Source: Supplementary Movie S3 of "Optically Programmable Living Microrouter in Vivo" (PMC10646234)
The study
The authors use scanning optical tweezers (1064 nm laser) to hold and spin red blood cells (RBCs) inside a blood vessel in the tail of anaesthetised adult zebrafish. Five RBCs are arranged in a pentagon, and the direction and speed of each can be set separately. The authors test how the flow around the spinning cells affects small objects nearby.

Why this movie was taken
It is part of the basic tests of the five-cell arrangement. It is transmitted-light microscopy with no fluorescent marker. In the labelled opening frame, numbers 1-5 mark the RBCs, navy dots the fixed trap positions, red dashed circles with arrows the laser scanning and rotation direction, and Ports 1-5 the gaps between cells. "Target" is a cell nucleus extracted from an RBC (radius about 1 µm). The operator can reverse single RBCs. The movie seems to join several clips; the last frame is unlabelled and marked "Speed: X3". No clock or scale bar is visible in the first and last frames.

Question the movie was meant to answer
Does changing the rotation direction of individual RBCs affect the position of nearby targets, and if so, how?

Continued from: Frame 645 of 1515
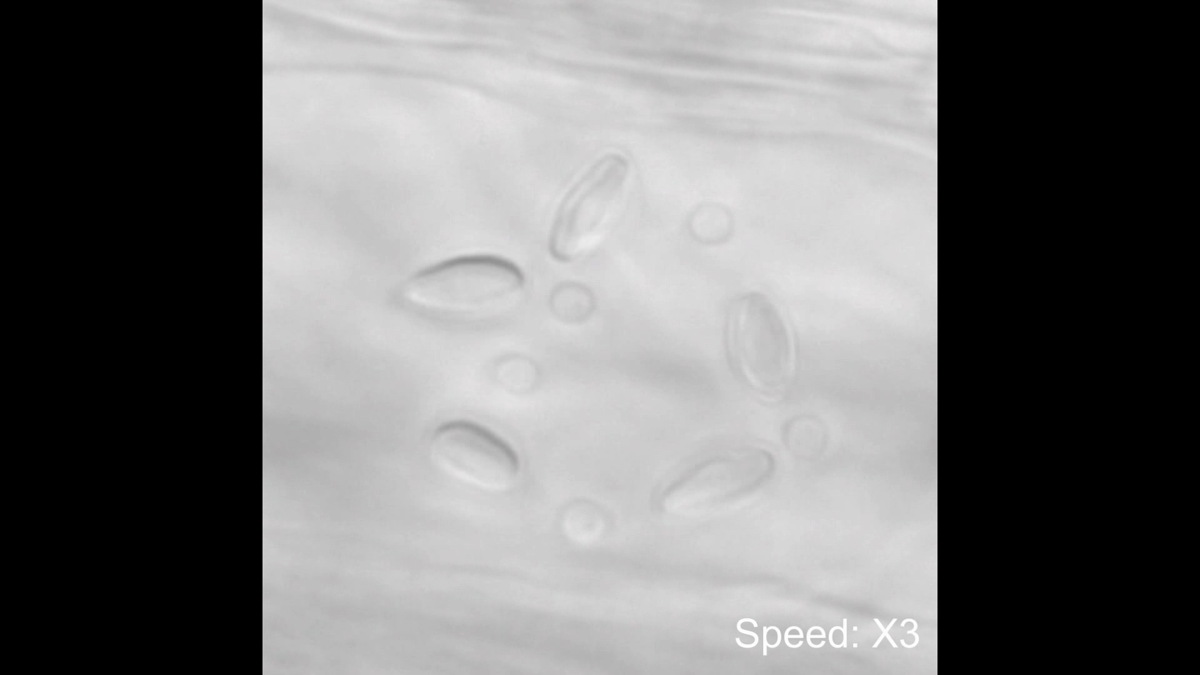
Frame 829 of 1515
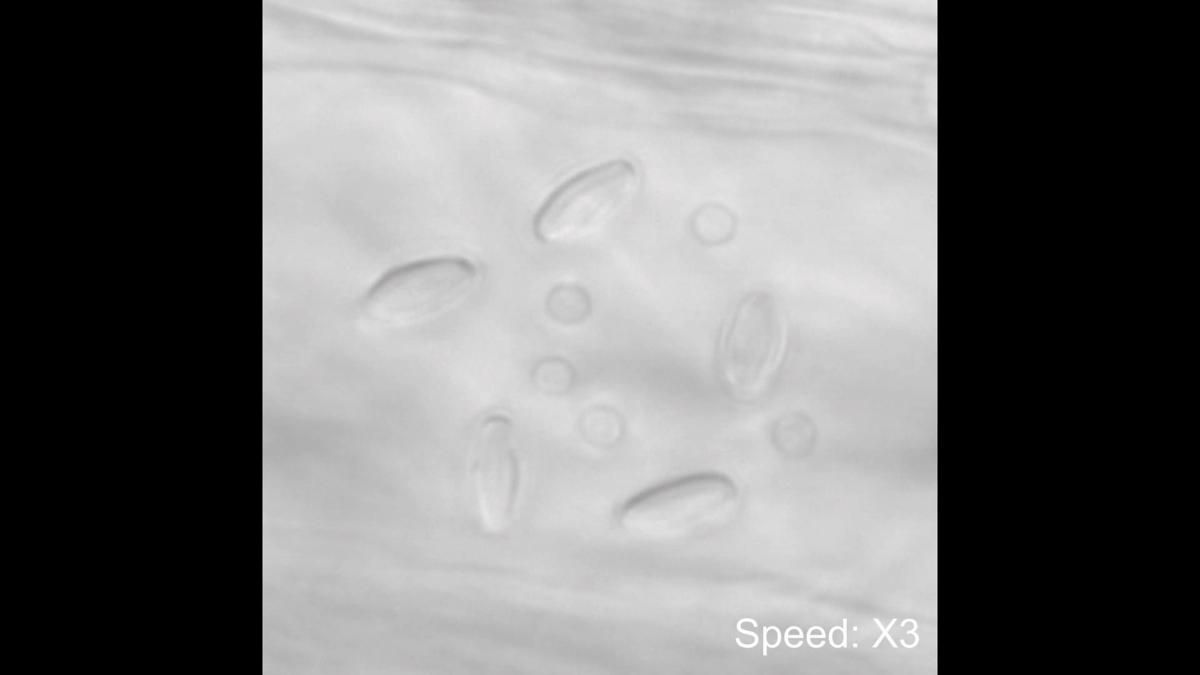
The reversed red cells have brought a third target into the pentagon. Early on, with cell 2 still anticlockwise, the second target finishes its entry, moving inward by nearly one diameter, then stays put although that cell does not return to clockwise until about frame 715. Cell 3 then runs anticlockwise (about frames 727-799). The third target, waiting at Port 3, begins to creep inward within about a turn, then quickly travels about two diameters (roughly 4-5 µm) and stops, again before its cell is switched back. The next cell round the ring, cell 4, turns anticlockwise near frame 817, but its target has not yet entered.

The first two targets barely shift as the third arrives, and all three stay separate. Weak flow in the interior or traps could explain this. Because targets stop while the driving cell is still reversed, a trap is the more likely brake. The newest later changes from bright-centred to a faint ring without much sideways motion, probably by moving in depth. The two outside targets show little net displacement, arguing against general drift.

Each red cell's centre circles its pivot as it turns, so the flow it drives should pulse with each turn.

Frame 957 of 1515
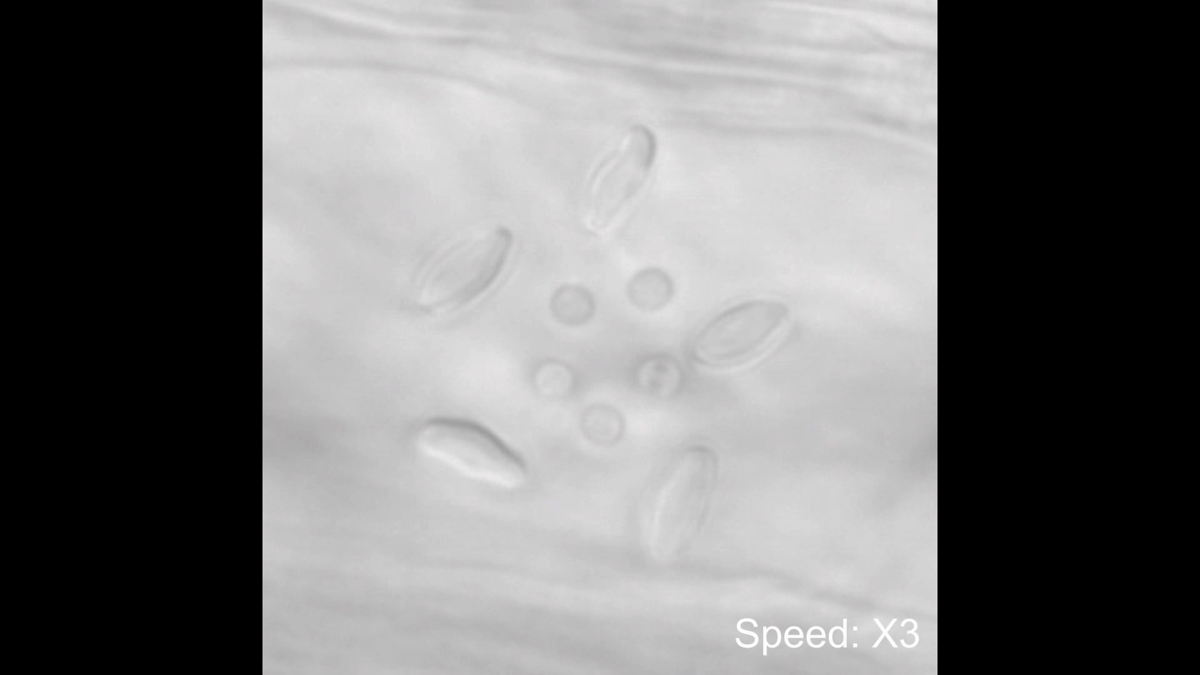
The reversed red cells have now brought all five targets inside the pentagon. Cell 4 runs anticlockwise until about frame 910, and after some three turns the fourth target quickly crosses Port 4, travels about 3.5 of its own diameters (roughly 7 µm) inward and stays there. Cell 4 returns to clockwise, cell 5 reverses near frame 925, and about two turns later the fifth target leaves Port 5 and has moved in by about two diameters. Input has thus gone round the ring with one reversed cell for each gap.

Weak interior flow alone would not pin the settled targets. Free bodies this small should diffuse by a sizeable part of a diameter over several seconds, yet they shift far less, even with a red cell end close to the fourth. Traps therefore probably hold targets between moves, and a trap could also have helped carry them in.

Two dark spots inside the fourth, possibly condensed chromatin, change orientation. They lie almost level until about frame 916, then turn by most of a right angle by the end, mostly after the neighbouring cell 5 has reversed. The target may be turning in the altered shear while held in place, though one coincidence does not prove it.

The red cell between Ports 2 and 3 looks arched in some orientations, from bending or tilt.

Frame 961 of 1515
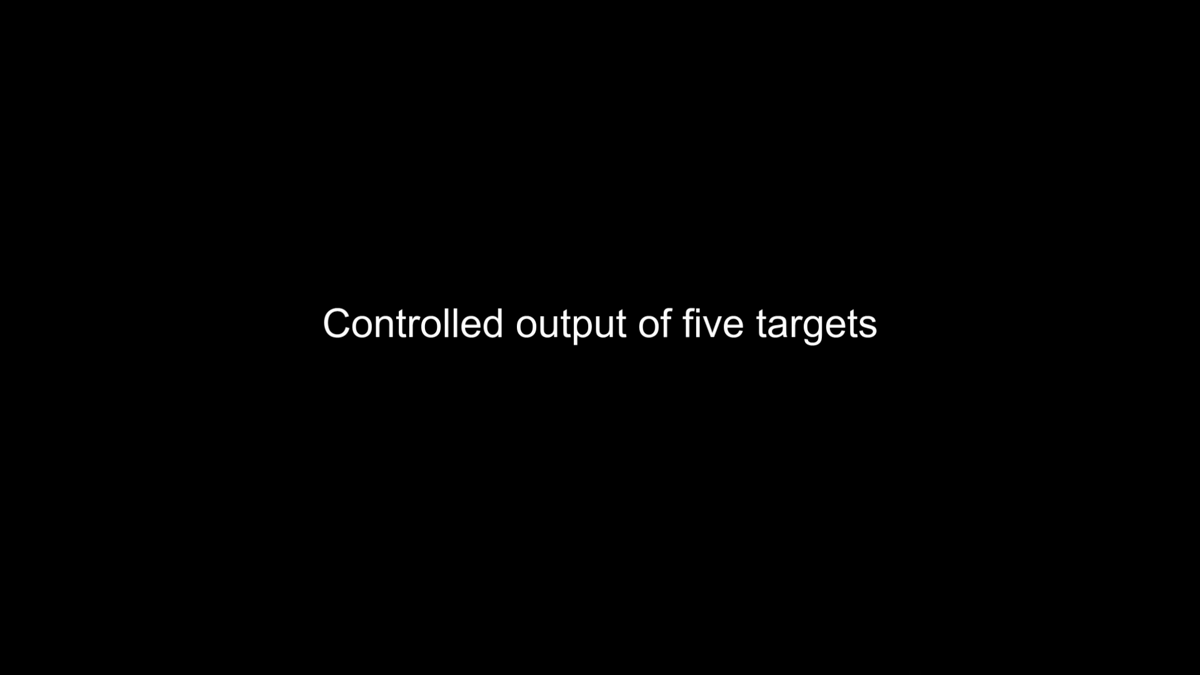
The red cells and targets are out of view behind a title, so this short interval adds nothing about their motion. The last view left five separate targets inside the pentagon, though the fifth had only just entered, so its final resting place is unknown.

The next trial asks the same rotors to send all five out. If all cells start clockwise, each gap can serve as either inlet or outlet: reversing one of its two flanking cells should draw plasma in, and reversing the other should drive it out. Output is probably the harder test of selectivity, because the targets now sit only about one to two diameters apart. A stream toward one gap, or drag from a departing target, could pull its neighbours along. If one target leaves while the others do not even jitter, traps are probably holding them; if they shift slightly toward the open gap, they are more likely feeling the flow.

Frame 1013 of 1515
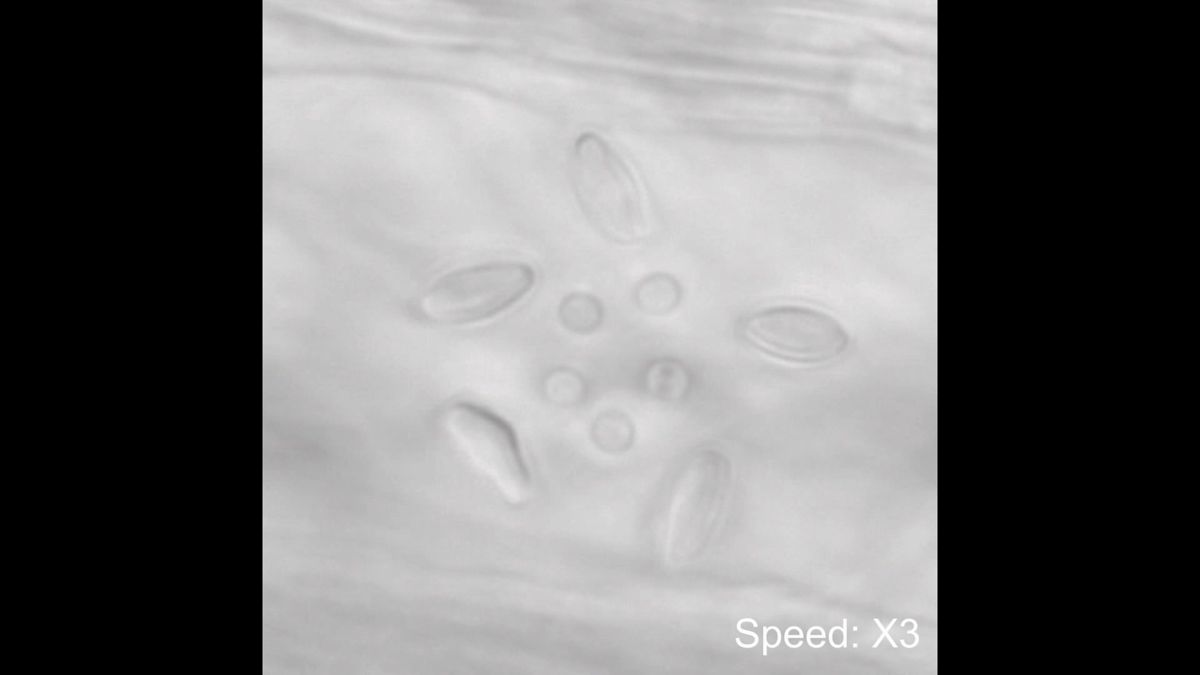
The five red cells now surround all five targets, and none has yet left. Each target lies roughly opposite its own gap, in a small ring around an empty centre. Neighbours are only about 1.5 to 2 diameters apart, so a stream drawing one out could tug the next. Loose nuclei would probably not keep such even spacing without help, so traps may be holding them, or the operator may have placed them during the cut.

One target carries two dark spots, like the fourth of the input trial, so this is probably the same set, with the fifth now fully inside. The spots also make that target easy to follow.

The red cell profiles differ: most are smooth ellipses, but one is angular, probably from tilt or trap-induced bending of its soft body. If it stirs less evenly, targets beside it may leave at a different speed. This single view shows neither rotation nor reversal.

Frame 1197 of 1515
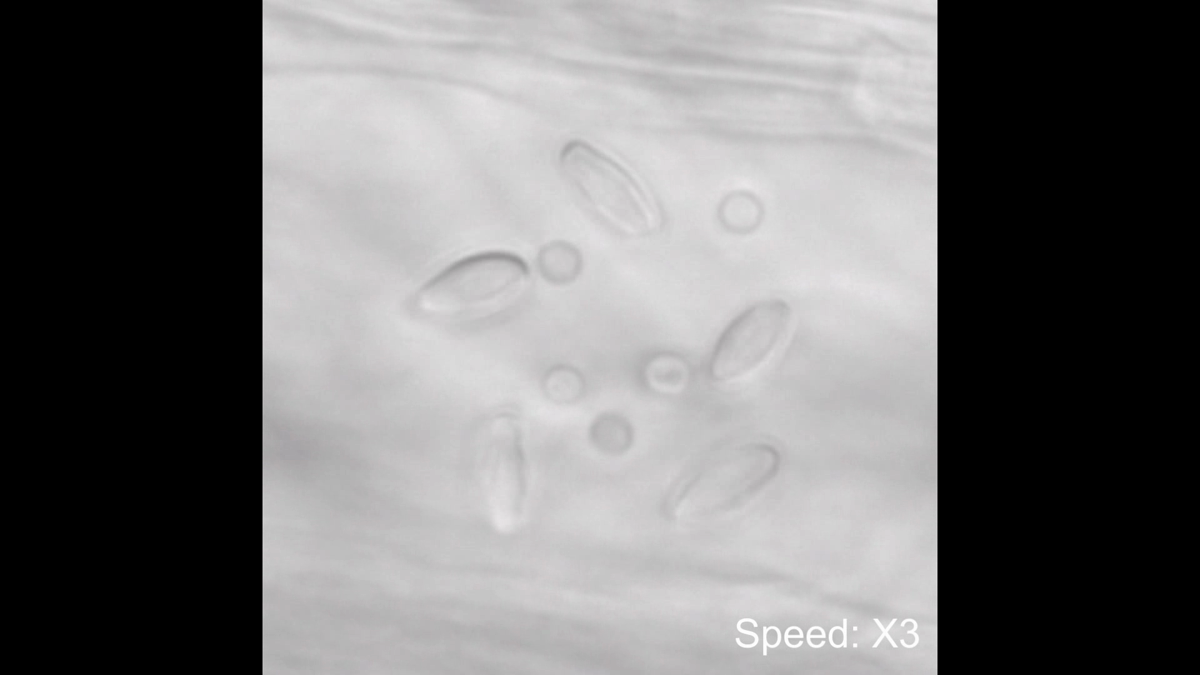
Single-cell reversals have begun emptying the pentagon: one target is out and a second is leaving. Cell 1 runs anticlockwise from about frame 1036 to 1141 while the others stay clockwise, which should open an outward stream through Port 5. The first target hardly moves for several turns, creeps outward by about half a diameter, then passes quickly between cells 5 and 1 and stops just outside, about 2.7 diameters (5 µm) from its start, before cell 1 is switched back. Cell 2 reverses near frame 1162, and about two turns later the target opposite Port 1 moves outward by just over one diameter until its outline meets the end of a red cell. Cell 1, reversed for input through Port 1 earlier, thus now serves output through its other gap.

The other three shift by little more than a tenth of a diameter, even though they began close to those leaving. Neither the outward stream nor drag from the departing targets pulls them along. Such steadiness favours traps holding them, and the exited target's halt may be trap-held too.

The angular red cell looks slender and smooth at some orientations and bent at others. Its distortion is therefore not a fixed shape; it probably reflects changing tilt or reversible bending as it turns.

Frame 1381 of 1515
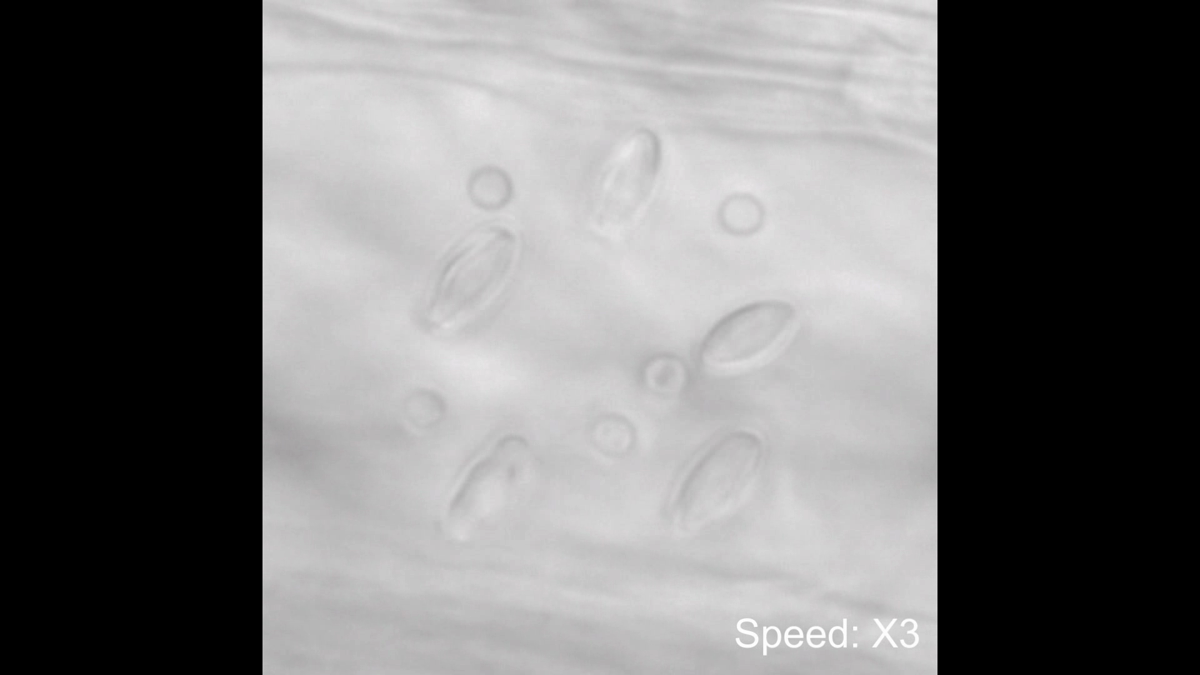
The rotating red cells have now emptied three of the five targets from the pentagon, and the reversal has moved on round the ring. With cell 2 anticlockwise until about frame 1264, the second target finishes its exit quickly through Port 1 and stops about 2.4 diameters (5 µm) from where it was. Cell 3 then runs anticlockwise until about frame 1369. The third target waits briefly, crosses Port 2 and settles about 3.4 diameters (7 µm) away. Cell 4 reverses near the end of the interval, but its target has not yet left.

Both earlier targets stay put once outside while the cells keep turning, and the two left inside show almost no sideways shift, so traps probably hold them. One of those two nevertheless changes from dark to pale around the time the third leaves, probably by moving in depth. Optical traps generally grip less firmly along the beam, so out-of-plane flow could shift it that way; a trap adjustment is equally possible.

The reversed cell beside the third target's exit becomes strongly arched as it turns, which makes its spin harder to read, yet the target still leaves. Its uneven shape therefore does not prevent transport.

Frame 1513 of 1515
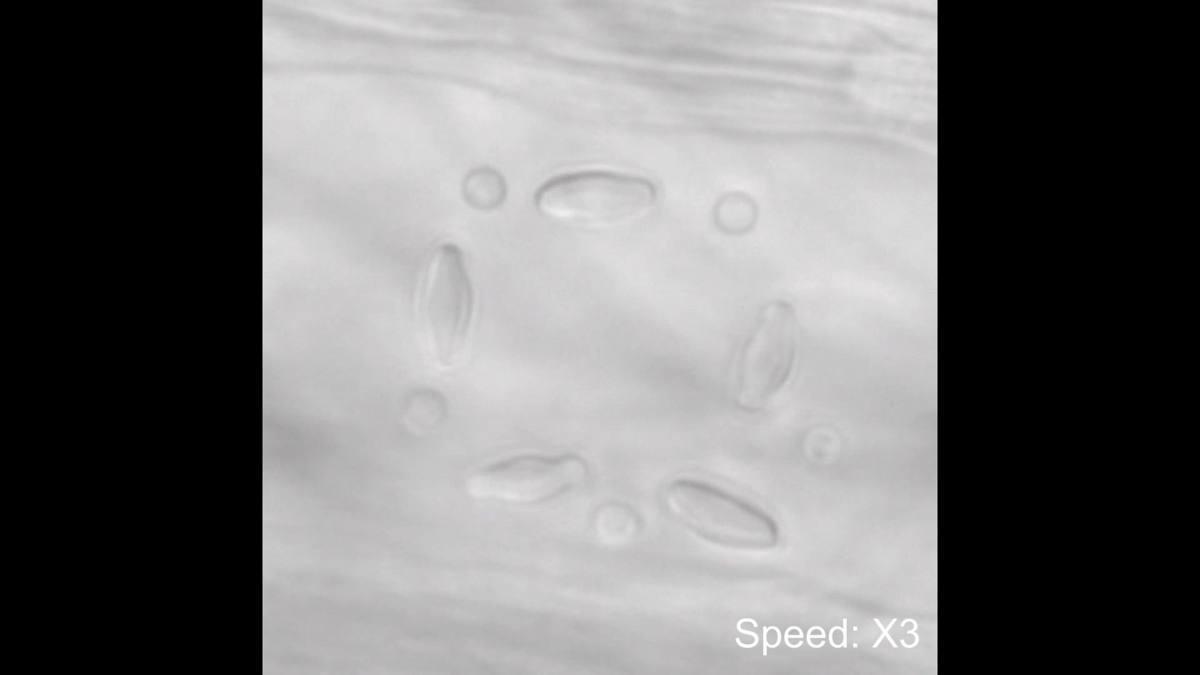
The reversed red cells have now emptied the pentagon, completing the five-target output trial. With cell 4 anticlockwise until about frame 1444, the fourth target creeps outward by less than half a diameter, then passes quickly through Port 3 and stops about two diameters (4 µm) from its start. Cell 5 reverses near frame 1459. The fifth target, marked by dark spots, still stays put for about four turns, even when a red cell end sweeps up to it, then abruptly leaves through Port 4, about four diameters (8 µm) away. The exits follow the ring, one reversed cell for each.

The other exited targets shift by only about a tenth of a diameter. Holding still beside a turning, already reversed cell and then leaving suddenly fits a trap releasing the fifth target into an outward stream.

Across the trials, targets crossed chosen gaps in both directions only after the appropriate neighbour had reversed, while other targets stayed. This supports local, switchable flow, with traps probably deciding which target is free to follow it. A direct trap pull is not excluded; stopping the rotors while leaving the traps unchanged would separate the two.

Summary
Five trapped red blood cells act as independently turning rotors in the plasma of a zebrafish tail vessel. At this scale viscosity dominates, so each cell drags nearby plasma with it. Between two neighbours spinning the same way, the facing sides shear the fluid; reversing one should instead drive a stream through their gap. Rotating trapped red cells have driven blood flow in zebrafish vessels before (PMC7375249).

With no clock, I give frame numbers. After a still opening (53-101), the cells turned clockwise at a shared average rate. Cell 3 reversed near 178, and one nucleus entered through Port 3, moving about 10 µm to the centre (205-229). Cell 1 reversed near 328, and the nucleus left through Port 5, again about 10 µm (by 400). In the five-target clips, cells 1 to 5 were reversed in turn, each normally restored before or about when the next reversed. Five targets entered through Ports 1 to 5 (484-957; the fifth was still entering when the clip ended), then left through Ports 5, 1, 2, 3 and 4 (1036-1513). Waiting and settled targets barely moved beside turning cells, so traps probably held them between moves.

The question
Yes, with a caveat about cause. Nearby targets change position, and selectively, after a neighbouring cell reverses from clockwise to anticlockwise. In all twelve transits the expected cell reversed first: cell 3 for input through Port 3 and cell 1 for output through Port 5, then cells 1 to 5 in order in each five-target trial. Reversing a cell can draw a target in through the gap on one side of it or send one out through the gap on the other side. This is the direction expected when the two facing sides are aligned. The moves were about 4-10 µm, while other targets shifted by only about a tenth of a diameter.

Reversal alone does not seem to set the timing. Targets often waited several turns after it, stopped while the cell was still reversed, and stayed put in gaps where a return stream was expected. Trap release or direct trap pull is therefore not excluded, and no control with stopped rotors was seen. Spin was clearest in the single-target trials and for cells 2 and 5 in the five-target trials; it was noisier for irregular or arched cells.

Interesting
1. One red cell, cell 3, looks slender, angular or strongly arched as it turns (853-1513), yet still served as a reversed rotor. Its soft membrane and cytoskeleton may bend reversibly under trap and viscous forces, or its tilt may simply change; another cell briefly showed its broad face (364), so tilting does occur. Confidence in bending is moderate to low; three-dimensional imaging at several laser powers and spin rates would separate these.

2. The spotted target's two dark spots turned by most of a right angle while it stayed in place (916-957), mostly after the neighbouring cell 5 reversed. They may be condensed chromatin, with the nucleus turning in residual shear. Confidence is moderate for turning, low for chromatin and for the link to the reversal. A DNA dye, with tracking while single rotors run, reverse and stop, would test these.

3. Targets passed red cells, with outlines that met in this view (385, 1198), without visibly sticking. Exposed chromatin is often sticky, so these nuclei may keep an intact envelope or a protein coat, or they may have passed at a different depth. Confidence is high that no lasting attachment was seen, low on the cause. Envelope staining and trapped contact tests with intact and permeabilised nuclei would help.

